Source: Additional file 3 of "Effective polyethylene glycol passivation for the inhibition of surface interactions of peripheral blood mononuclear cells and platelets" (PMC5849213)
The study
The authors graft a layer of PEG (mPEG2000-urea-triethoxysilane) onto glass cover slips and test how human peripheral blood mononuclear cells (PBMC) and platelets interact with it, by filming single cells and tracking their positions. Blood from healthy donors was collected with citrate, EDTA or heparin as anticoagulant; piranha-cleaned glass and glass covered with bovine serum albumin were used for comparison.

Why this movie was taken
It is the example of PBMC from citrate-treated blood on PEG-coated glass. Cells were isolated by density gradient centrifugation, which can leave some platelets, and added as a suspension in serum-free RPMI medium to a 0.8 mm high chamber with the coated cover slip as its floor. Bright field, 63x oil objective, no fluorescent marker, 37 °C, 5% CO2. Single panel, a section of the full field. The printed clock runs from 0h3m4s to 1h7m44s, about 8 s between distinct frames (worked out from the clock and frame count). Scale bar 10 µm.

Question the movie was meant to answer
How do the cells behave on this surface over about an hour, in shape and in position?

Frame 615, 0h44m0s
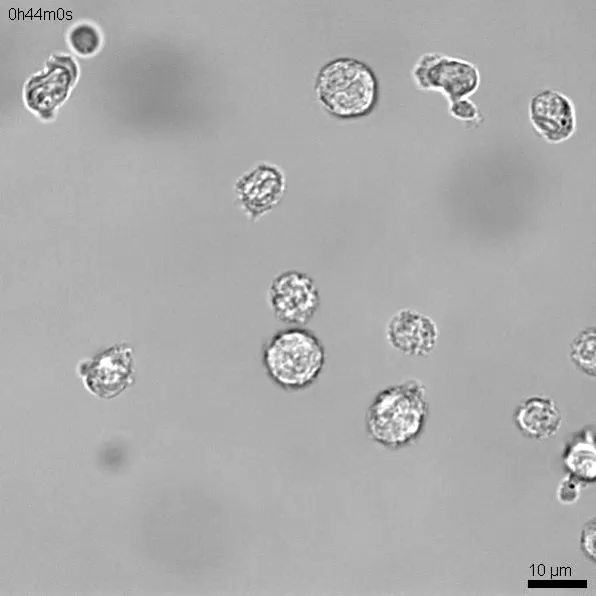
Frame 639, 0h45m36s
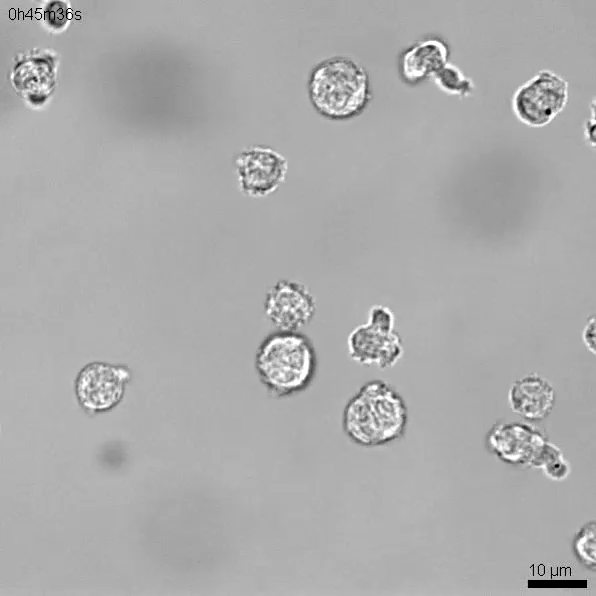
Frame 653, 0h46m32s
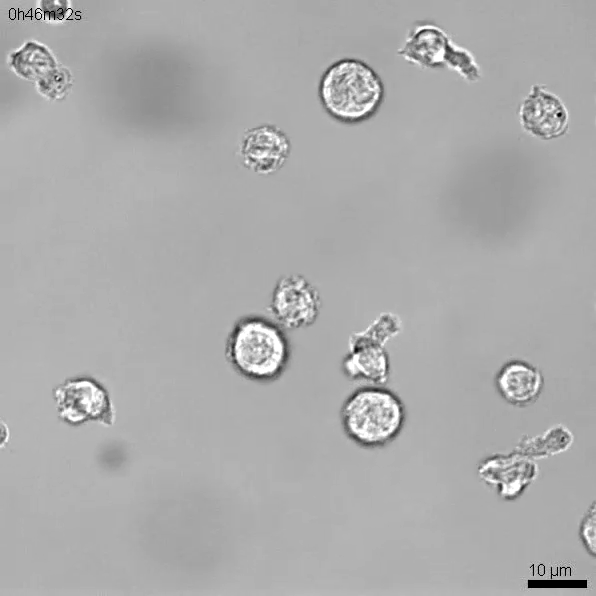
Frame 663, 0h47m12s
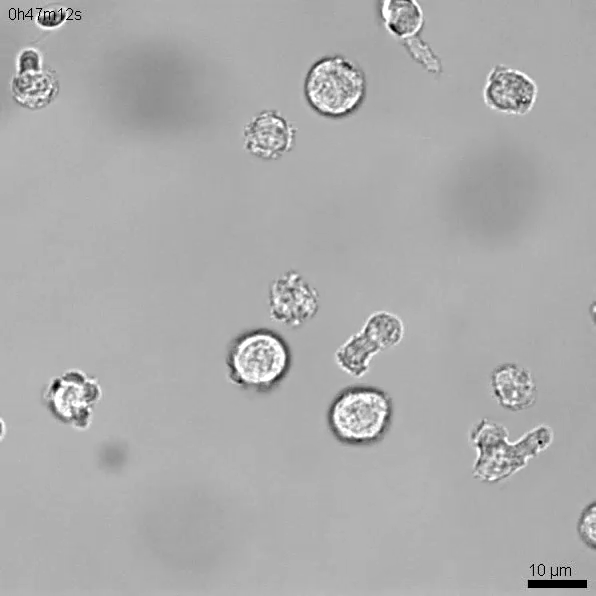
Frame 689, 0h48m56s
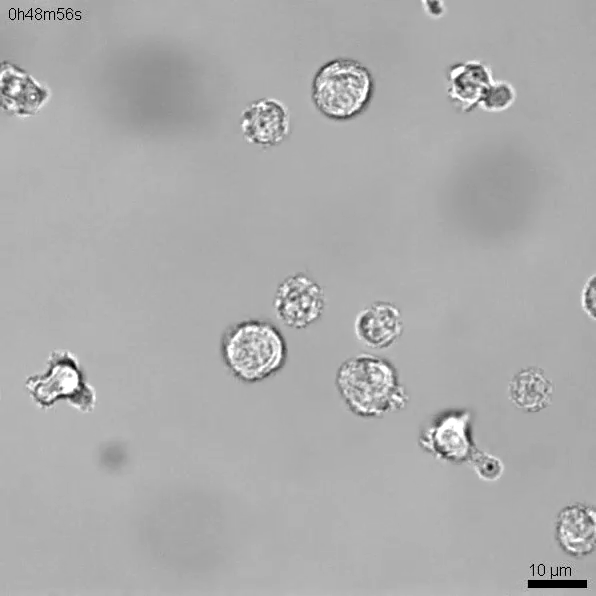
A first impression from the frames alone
A whole cell pours itself through its neck into its own side lobe, which stays nearly in place. Seen: a round cell grows a smooth lobe, the lobe swells as the ruffled body narrows to a stalk, and the cell becomes round again where the lobe was. The lobe stayed roughly in place while the centre of mass moved about 3-4 µm, with no flat lamella. The granule-marked and upper-left cells made similar transfers. Inference: cortical contraction at one pole probably drives cytoplasm into a weaker cortex at the other. Volume exchange between two spheres joined by a variable neck is the scheme of the theoretical 'pushmepullyou' low-Reynolds swimmer, so this cycle could give displacement without grip. A briefly held lobe would also fit and would make the lobe an anchor. Telling these apart would separate swimming from adhesion on a passivated surface.

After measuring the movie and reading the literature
Unattached blood cell pours into its own lobe
A small white blood cell on a slippery coating pinched off a lobe and then emptied its body into it within about a minute, but it moved no further than passive neighbouring cells do, so swimming is not shown.

What could not be tested comes first: these bright-field files carry no actin, myosin, nuclear or contact signal, so cause, lobe identity and grip are inferred. Swimming would need many cycles per cell; I measured one cycle of one cell, and it came out against a need for swimming.

The event is real. A small mononuclear cell, round at frame 615, pinches off a smooth dark knob by 631-633. The knob persists while the body ruffles. From 655 to 669 the body narrows and empties into the knob, and by 679 the cell is round again. The lobe radius grows from about 2 to nearly 3 um while the rest shrinks from about 3.8 to 0.6 um. I followed four such cells in this movie to the end and one in the heparin PEG movie; the EDTA PEG movie gives a partial case. These were selected by eye, so they give no frequency, and another knobbed cell did not transfer while in view. On albumin some loose cells are also two-lobed, so dependence on PEG is not shown. Sampled frames on glass show none.

Displacement is ordinary. During the pour the cell moved 2.47 um; 63 of 123 passive windows moved at least as far. Over the cycle it moved 3.45 um; 14 of 19 did. Cells' steps are uncorrelated, so this is not stage shake. A rough two-sphere stroke is 0.16 um, at most about 1 um, invisible here. A held lobe is not shown either, although the lobe is on the still side: 9 of 64 passive windows match it. In the granule cell the necked knob itself travelled about 7 um in 80 s.

The likeliest reading is ordinary amoeboid shape change, with one part of a constricted cell collapsing into the other, probably by cortical contraction. Whether the lobe is a rear uropod or a large bleb is open: in one cell the granule sits in the knob throughout, in another it lies outside the swelling lobe.

The source paper mentions unquantified protrusions and ascribes motion to diffusion and drift; Figs 6-8 do not show the transfer. The nearest papers opened cover swimming deformation in fly cells, reporting no support for shape-driven lymphocyte swimming, and contractile polarity in suspension. What remains new is only a descriptive case in human blood cells on PEG.

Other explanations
(1) Pushmepullyou swimming: under 5% as a demonstrated cause. Needs many cycles and displacement along the neck axis; only 1 cycle of 1 cell measured. For: lobe ratio and separation both vary. Against: 63 of 123 passive windows moved as far during the pour and 14 of 19 over the cycle; crude two-sphere term gives 0.16 um, bound about 1 um (formula from memory, overlapping spheres, wall near). Not excluded, undetectable here.
(2) Held lobe (anchor or soft tether): about 20%. For: the lobe's SD of 0.84 um is on the still side. Against: 9 of 64 non-overlapping passive windows (17 tracks) are as still (23 of 200 overlapping); 1 um jitter versus 0.33 um for a transiently still cell; knob of the granule cell moves about 6.8 um in 80 s, endpoints only. This argues against a need for anchoring in that cell, not in the target. Contact imaging missing.
(3) Rotation, overlap or defocus: about 5%. For: bright out-of-plane parts at 645-653 and a swelling projected area. Against: both parts in profile at 655-669; recurs in 4 further cells.
(4) Two touching cells: rejected for the target, which is single at 615-619 and 679 with similar area.
(5) Death blebbing: unlikely, cell rounds up and goes on diffusing.

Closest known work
Nearest opened: PMC12148041 (passages): Drosophila fat body cells swim with actomyosin waves, elongating and rounding; states that primary human T cells, neutrophils and macrophages swim in vitro and that no evidence was found there for shape-change propulsion in lymphocytes and macrophages. Same: unattached amoeboid deformation and the swimming question. Differs: measured sustained migration, other cell type, no dumbbell transfer in the passages read.
PMC4328143 (opened, a check, passages): contractility-driven stable-bleb polarity in suspension with a belt-like constriction, reversible; migration on PEG under confinement. Differs: zebrafish progenitors, LPA; no full body transfer in the passages read.
PMC7499394 (Aoun 2020, human T lymphocyte swimming): tried, not in the open collection; known only through a check.
Abstract only: PMC7010256 (10-38% of CLL cells polarise spontaneously), PMC2808253 (T-cell uropod and blebbing), PMC3212573.
From memory, unchecked: Lewis constriction rings in lymphocytes; Bornens 1989 lymphoblast oscillation; not found by searches 31 and 34.
Left as new: only this description of the transfer in human PBMC on PEG, a descriptive case.

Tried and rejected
Against my own reading: the upper-right cell's granule lies outside the swelling lobe, so the uropod reading was lowered; BSA frames show two-lobed cells, so my earlier claim of absence there is withdrawn; a knobbed cell at 601-649 does not transfer while seen; the lobe is stiller than most passive windows (9 of 64 as still), so a soft tether was raised to 20%.
Rejected: displacement as evidence of swimming; stage jitter. Passive windows come from few tracks (8 for 240 s) and include drift, and may include transiently tethered cells.
Discarded: granule MSD in a check (12 detections with gaps); only its 633-653 endpoints are used. Segmentation of a check merged the target with a neighbour and was replaced; some contours still hold a sliver of the neighbour. Lobe circles mean nothing after about 673. Stroke estimate is crude. Frequency of transfers was not measured.

